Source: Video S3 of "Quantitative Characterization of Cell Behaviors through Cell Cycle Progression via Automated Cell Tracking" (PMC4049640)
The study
The authors build an automated live-cell tracking system (segmentation, frame-to-frame association, offline editing, lineage construction) and use it to measure cell geometry and motion through the cell cycle in three human breast epithelial cell lines.

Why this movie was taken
It shows tracking of MCF-10A non-transformed breast cells in plastic six-well culture after manual offline correction of tracking errors; companion videos show the raw images and the tracking before correction. Imaging is label-free negative phase contrast, 10X, in which cell bodies, including mitotic ones, appear brighter than the background. Single panel. Overlays: red outlines are detected cell contours, green numbers appear to be cell labels, coloured lines are cell trajectories. In a related figure trajectory colour marks cell generation; the exact colour key of this movie is not stated. Not every cell is outlined; the analysis kept cells present in the first frame and their offspring. Images were taken every 2 min; the printed clock (h:min:s) runs from 00:02:00 to 39:54:00, so movie frames are about 8 min apart. No scale bar.

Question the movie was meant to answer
How do individual cells and their descendants move, change shape and divide over the recording, and how well does the corrected tracking follow them?

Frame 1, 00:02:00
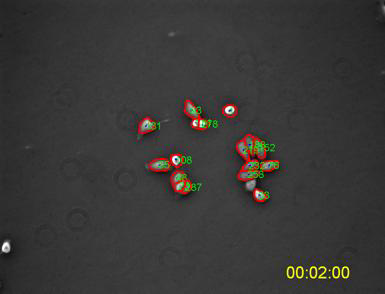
MCF-10A cells are non-transformed human breast epithelial cells that, at low density on plastic, behave partly as single migrants and partly as an epithelium. From other work, actin-driven protrusions and integrin adhesions pull each cell along, E-cadherin junctions hold neighbours together, and growth factors in the medium, EGF especially, drive both motility and cell-cycle entry. At mitosis the cell loosens its adhesions and its cortex stiffens, so it rounds up, then splits and respreads as two daughters. The experiment follows founder cells and their offspring for about 40 hours, enough for one or more divisions per lineage, to ask how shape and movement change through the cycle.

At the start the culture is very sparse, with roughly sixteen tracked cells in a few small groups and open substrate all around. Most are elongated and moderately bright, as expected of attached interphase cells, and several lie flank to flank, probably as sisters or adhering neighbours. One isolated cell and another beside the left-hand group are round and very bright, so thick and poorly spread; they may be in mitosis, though weak attachment or dying would look similar. A compact bright pair in the upper group could be newly divided daughters, but a single frame cannot show that.

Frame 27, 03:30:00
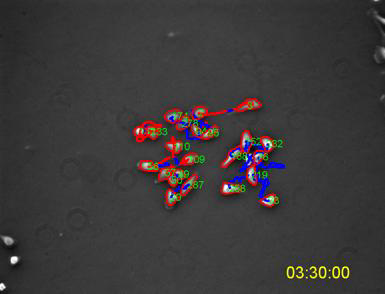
Six founders divide in this interval, raising the tracked population to about 23, and both round, bright cells from the first frame prove to have been mitotic: each is two cells by 00:34. Four attached founders follow in turn: the far-left cell, its elongated neighbour in the left group, one in the upper group and one in the lower left. Each rounds up, and within about 40 minutes of being seen round it is two respreading daughters. That speed fits a brief loosening of adhesion, cytokinesis and prompt reattachment.

Daughters separate to very different extents. The isolated cell's pair moves apart quickly, then slows; the line joining them is their track, not a cytoplasmic bridge. The early compact pair also respreads and separates, supporting recent division.

The right-hand group shows no tracked division but loosens, its cells turning, elongating and exchanging neighbours, so its junctions are probably weak and transient. The clustering of divisions on the left may reflect related cells sharing cycle timing, or chance.

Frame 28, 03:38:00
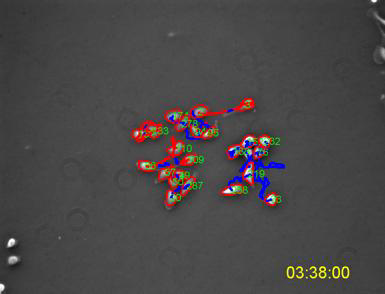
Several cells draw in their long ends within these eight minutes, and no tracked cell divides. In the upper part of the right-hand group, two elongated cells become compact and lie closer to their neighbours, so this part of the group tightens after its earlier loosening. The outlying daughter of the isolated pair also shortens markedly, pulling in its outer end. A faint strand beside its track could be a thin trailing process or retraction fibre.

Shortening this fast fits release of adhesions and actomyosin contraction, as in the retraction phase of crawling. Early mitotic rounding is the main alternative, and only a later split would show it. Because separate cells shorten together, a brief shared disturbance is also possible.

The response is not uniform: the lower-left cell of the right-hand group draws out a tapered end, while the recently divided left-hand cells mostly keep their positions, apparently still respreading with little net migration.

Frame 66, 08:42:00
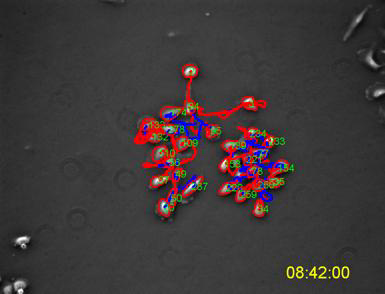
The right-hand group now goes through its own burst of division while the left-hand cells only migrate. All eight cells there, one of them not outlined, round up and split between about 04:02 and 05:38, three of them together at 04:18, so the tracked cells rise from seven to fourteen. The first to split is one of the cells that had shortened at 03:38, so mitotic rounding explains part of that contraction. Timing this tight suggests that the group are sisters and cousins still in step, though shared local conditions could do the same. Most daughters stay packed together, so the group becomes denser; restored adhesion or short dispersal could both explain that.

The isolated pair shows no division. The outlying daughter's earlier shortening was retraction: it crawls back beside its sister by 04:26, then reverses to its old position. The sister elongates, moves rapidly outward by 06:58, then stays compact and nearly still for over 1.5 hours. Mitotic cells here are round for only about 15 to 30 minutes, and this one is half-round behind a thin outer lamella, so it is probably a paused, poorly spread interphase cell.

On the left, the far-left daughter and one neighbour relocate within the group, probably now in G1 or S phase.

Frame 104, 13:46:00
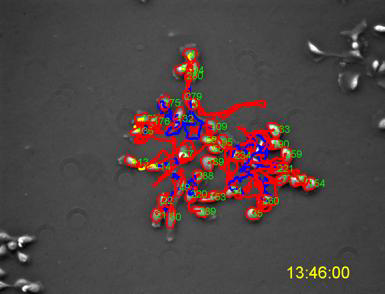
The left-hand and upper cells divide again as a population while the right-hand group disperses, so proliferation and migration together bring the two groups into contact. About eight cells divide between about 10:00 and 13:15, lifting the tracked total from about 30 to nearly 40. They are of two kinds. Four are founders dividing for the first time: the two lowest cells at about 10:02 and two upper cells at about 11:46 to 12:00. The others are daughters dividing again about 11 to 12 hours after birth, and their own daughters draw a new trajectory colour, probably marking the next generation. The founders therefore began at different points in the cycle, and the repeat dividers cycle fast for MCF-10A, which fits strong growth-factor drive.

The paused cell at the top stays fan-shaped until 11:22, rounds by 11:30 and is two cells by 11:46. Its cycle is about as long as those of the other repeat dividers, so its pause did not visibly delay mitosis. Two neighbours crawl toward it along the same path, perhaps following contact or deposited matrix; the lower one, a late founder, rounds and splits at the same moment. Its outlying sister returns to the main group.

On the right, cells leave the crowded centre, some outward in file and others into the gap on the left. Contact repulsion combined with weak junctions would explain this, so the earlier packing was transient.

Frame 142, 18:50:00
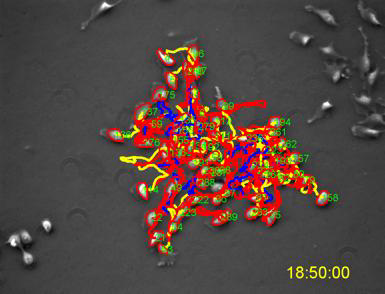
The right-hand lineages now enter a second round of division, about 11 to 12 hours after their first and about three hours behind the earliest left-hand repeat dividers. The outermost right-hand cell is two by 15:06 and two cells inside the group divide by 15:30. A right-edge neighbour is round at 17:06 and two by 17:22. The rounds now overlap, because many left-hand and upper cells divide for the second time in the same hours, including cells at the top and two near the lower tip. The tracked total climbs from about 40 to about 60. Daughters probably inherit part of the cycle timing of their founders, but the culture as a whole is losing step.

Motility stays high but is poorly directed. The far-left cell crawls outward until 15:30, then turns back into the group by 16:18, while a lower cell shuttles right, left and right again. One daughter of the outermost right-hand cell returns quickly toward the group as its sister stays outside. Such reversals suggest repeated repolarisation, with weak adhesion probably limiting escape. The gap between groups fills with cells, yet the edges advance little, so the merged colony mainly gets denser.

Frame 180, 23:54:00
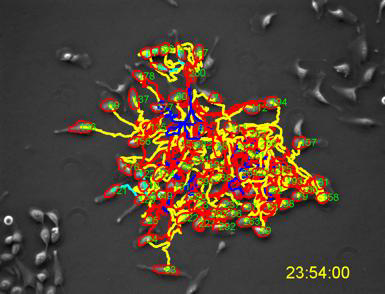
A third round of division now begins in the left-hand and upper lineages, about ten hours after their second, so these cells are still cycling fast despite crowding. The left-edge cell divides between 21:22 and 22:10, and a bright, round cell in the upper cluster follows by 23:06. Their daughters carry a new trajectory colour, probably a further generation. Other divisions continue: the upper-left edge cell rounds at 22:10 and is two cells by 23:06, one daughter moving outward and the other inward.

The left and lower edges now advance as single cells rather than a sheet. The far-left cell extends a long process outward, and its body follows fastest after 22:10. The lowest cell leaves the tip by 21:22, then stalls, stretched between two opposite processes, probably because competing protrusions pull equally. One upper-right cell reoccupies an earlier excursion path, possibly following deposited matrix. The right tip barely advances, while the interior keeps filling, so outward migration only partly relieves crowding.

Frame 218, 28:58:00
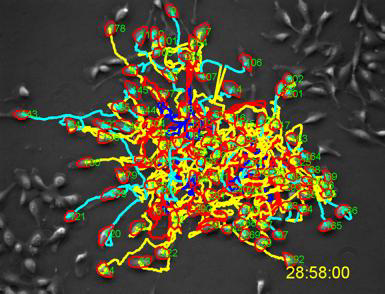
The third round of division now reaches the right-hand lineages, about ten hours after their second, so rapid cycling persists and the leading right-hand cells still trail the leading left-hand ones by over three hours. The outermost right-hand cell has divided by 25:38, and one daughter then extends the tip. The upper-right cell is round at 28:10 and two cells by 28:42. Untracked cells to the upper right also round up in a cluster around 27:14, so fast proliferation is culture-wide.

Dispersal now gains on crowding, as newborn daughters often lead it. The far-left cell rounds at 24:10 and is two by 24:34; one daughter crawls outward fast, then slows, while its sister stays behind. An elongated cell without an outline above the colony rounds at 26:50 and splits at 27:06, and its daughters part in opposite directions. The straight double line that ties them to the colony probably bridges a tracking gap, so their ancestry is uncertain. Older cells leave too, including one at the upper left and one at the lower right. The stalled lowest cell finally moves along its long axis, so one protrusion probably won. Mutual repulsion and open substrate would favour this scattering, with weak junctions permitting it.

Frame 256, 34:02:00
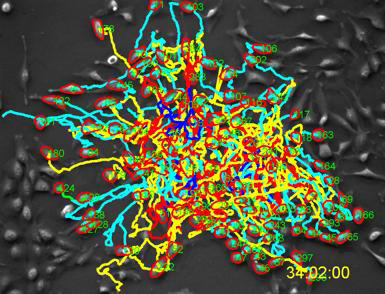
The oldest lineages start a fourth round of division as the colony spreads into its neighbours. At the lower left, a migrating cell rounds at 32:42 and is two by 33:06, about eleven hours after this leading left-hand lineage last divided; one daughter draws a track in a colour not seen before, probably the next generation. The cell beside it appears divided by 34:02. The left-edge cell is round by 31:22 and two cells by 31:46, but its daughters do not take the new colour, so it is probably a slower lineage still completing an earlier round. Cycling shows no clear slowing in the leaders, while lineages drift further apart in generation.

Motility remains high, and the far-left leader, the top leader and the lowest cell crawl out of view, so the tracked count now underestimates proliferation. Elongated upper-left cells advance on slender leading processes, and two cells follow toward the top. Escape is not permanent: one lower-left migrant returns inward by 30:42. Another left-edge cell nears untracked cells by 31:30, then turns away from them, which fits contact inhibition of locomotion, though spontaneous repolarisation could look the same. Open substrate is shrinking, so encounters like this probably increasingly steer dispersal.

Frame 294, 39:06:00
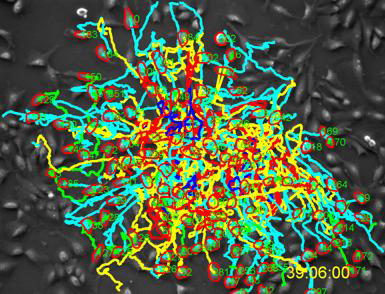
The fourth round of division now spreads through the left-hand lineages and reaches the right, while cells fill the remaining bare substrate. At the right tip, two sisters born at about 25:30 divide at about 35:46 and 36:02, again after roughly ten hours, and tracks in the newest colour follow there. An elongated left-edge cell is two by 34:34. The upper-left leader is two by 34:50, but its daughters keep an earlier generation colour, so it is probably a slower lineage. In both pairs one daughter heads outward while the other turns inward, so sisters still polarise independently after cytokinesis. Two more left-hand cells round up and divide by 35:46 and 37:22, and an upper right-hand edge cell is two by 38:02. The round, bright cell near the top is probably entering mitosis at the end.

Cells push down into the notch at the lower edge, smoothing the colony outline; open space and interior crowding would both favour this. The far-left cell instead shuttles along its own earlier path. The left-edge cell that had turned from untracked neighbours slows beside them, then rounds by 37:38 and splits at 37:54, so part of the slowing was probably the approach to mitosis rather than loss of repulsion. Its daughters lose their outlines by 38:26 in a crowd where another unoutlined cell divides at once, so their later fates go unrecorded.

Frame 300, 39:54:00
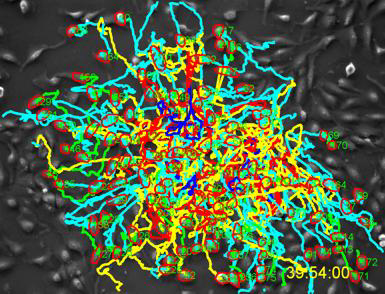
Division continues to the end of the recording without an obvious slowdown. The round, bright cell near the top was indeed in mitosis: by 39:30 it is two cells, which stay close to a neighbour and spread. The elongated upper-left leader draws in and is round by 39:14, then becomes two-lobed at 39:38, so it goes from a stretched migrant to cytokinesis in about 40 minutes; a single outline still covers both daughters. Untracked cells divide too: one at the upper left has two lobes by 39:22, then respreads as a pair, while a bright pair beyond the right edge flattens.

Migration makes little net headway over these 48 minutes; the far-left cell turns inward again. A right-edge cell becomes two-lobed at 39:22, then loses its outline, so its division may have gone unrecorded.

Roughly a hundred cells remain outlined. Four complete doublings of the sixteen or seventeen founders would give about 260, so the "rounds" described earlier were not universal. Founders that first divided hours after the others, slower lineages, exits and lost tracks probably explain the shortfall.

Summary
MCF-10A cells crawl, round up to divide, then respread, so a sparse culture becomes a dense, loosely joined colony. From other work, growth factors such as EGF drive both motility and cycling, while actin and integrins power crawling. About seventeen founders were tracked from 00:02. Six left-hand and upper founders divided by 03:30, and all eight right-hand cells (seven tracked) divided between about 04:02 and 05:38. The four remaining founders, left-hand and upper, first divided only at about 10:02–12:00. Second divisions began at about 11:46 on the left and 15:06 on the right and overlapped until about 19:00, as the groups merged. Third divisions began around 22:00 on the left and 25:30 on the right, and fourth divisions at about 33:06 and 35:46. Motility stayed high but poorly directed; after about 24 hours, leaders and newborn daughters scattered outward from the upper and left edges as single cells, probably because junctions were weak, while the lower-right core stayed closely packed. By 39:54 roughly a hundred cells were outlined, far fewer than four universal doublings would give, and division continued.

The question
The movie answers this partly. It clearly shows the qualitative sequence: attached cells shorten and round, stay round for about 15 to 30 minutes, split, respread within tens of minutes, and then migrate with frequent reversals (early divisions by 00:34–03:30, the top cell at 11:30–11:46, the leader's cytokinesis at 39:38). Family histories are easy to follow while cells are sparse, up to about 08:42. By 18:50, and especially at 34:02 and 39:54, overlapping tracks and labels hide individual cells. In the uncorrected companion video, many right-hand tracks keep the founder colour long after those cells have divided, so correction restored many mother–daughter links. Errors or gaps still remain: a right-hand founder that was never outlined and whose daughters join no lineage early on, a straight double track after 27:06, daughters' outlines lost after 37:54 and 39:22, and cells leaving view. Without per-cell measurements, tracking accuracy and cycle-dependent shape or speed cannot be quantified.

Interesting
First, leading lineages divided again about every 10 to 12 hours by the printed clock, well below the roughly 20 hours taken as typical for fully stimulated MCF10A cells (PMC5886578). Strong growth-factor drive could explain this, but an error in the printed time base would look the same. The leading left-hand cells stayed three to four hours ahead of the leading right-hand ones, and the right-hand founders divided almost together, so daughters may inherit cycle timing. However, the lag was not general, since four left-hand and upper founders started after the right-hand ones. Confidence is moderate; checking the frame interval, then sister and cousin correlations with a FUCCI cell-cycle reporter, would test it.

Second, sisters often took opposite directions, one outward and one inward (24:34, 34:34, 34:50). Repulsion or the orientation of cytokinesis could set this, but independent repolarisation could look the same. Confidence is moderate for the pattern and low for the cause. Comparing sister angles with randomised pairs, then perturbing Eph receptors or Rac, would separate these.

Third, some cells reused earlier routes: two followed a path to the top cell before 11:30, and the far-left cell retraced its own by 39:06. Deposited laminin or fibronectin could guide them, but crowding could channel them. Confidence is low; matrix staining, track-overlap statistics and fresh versus cell-conditioned substrates would test it.

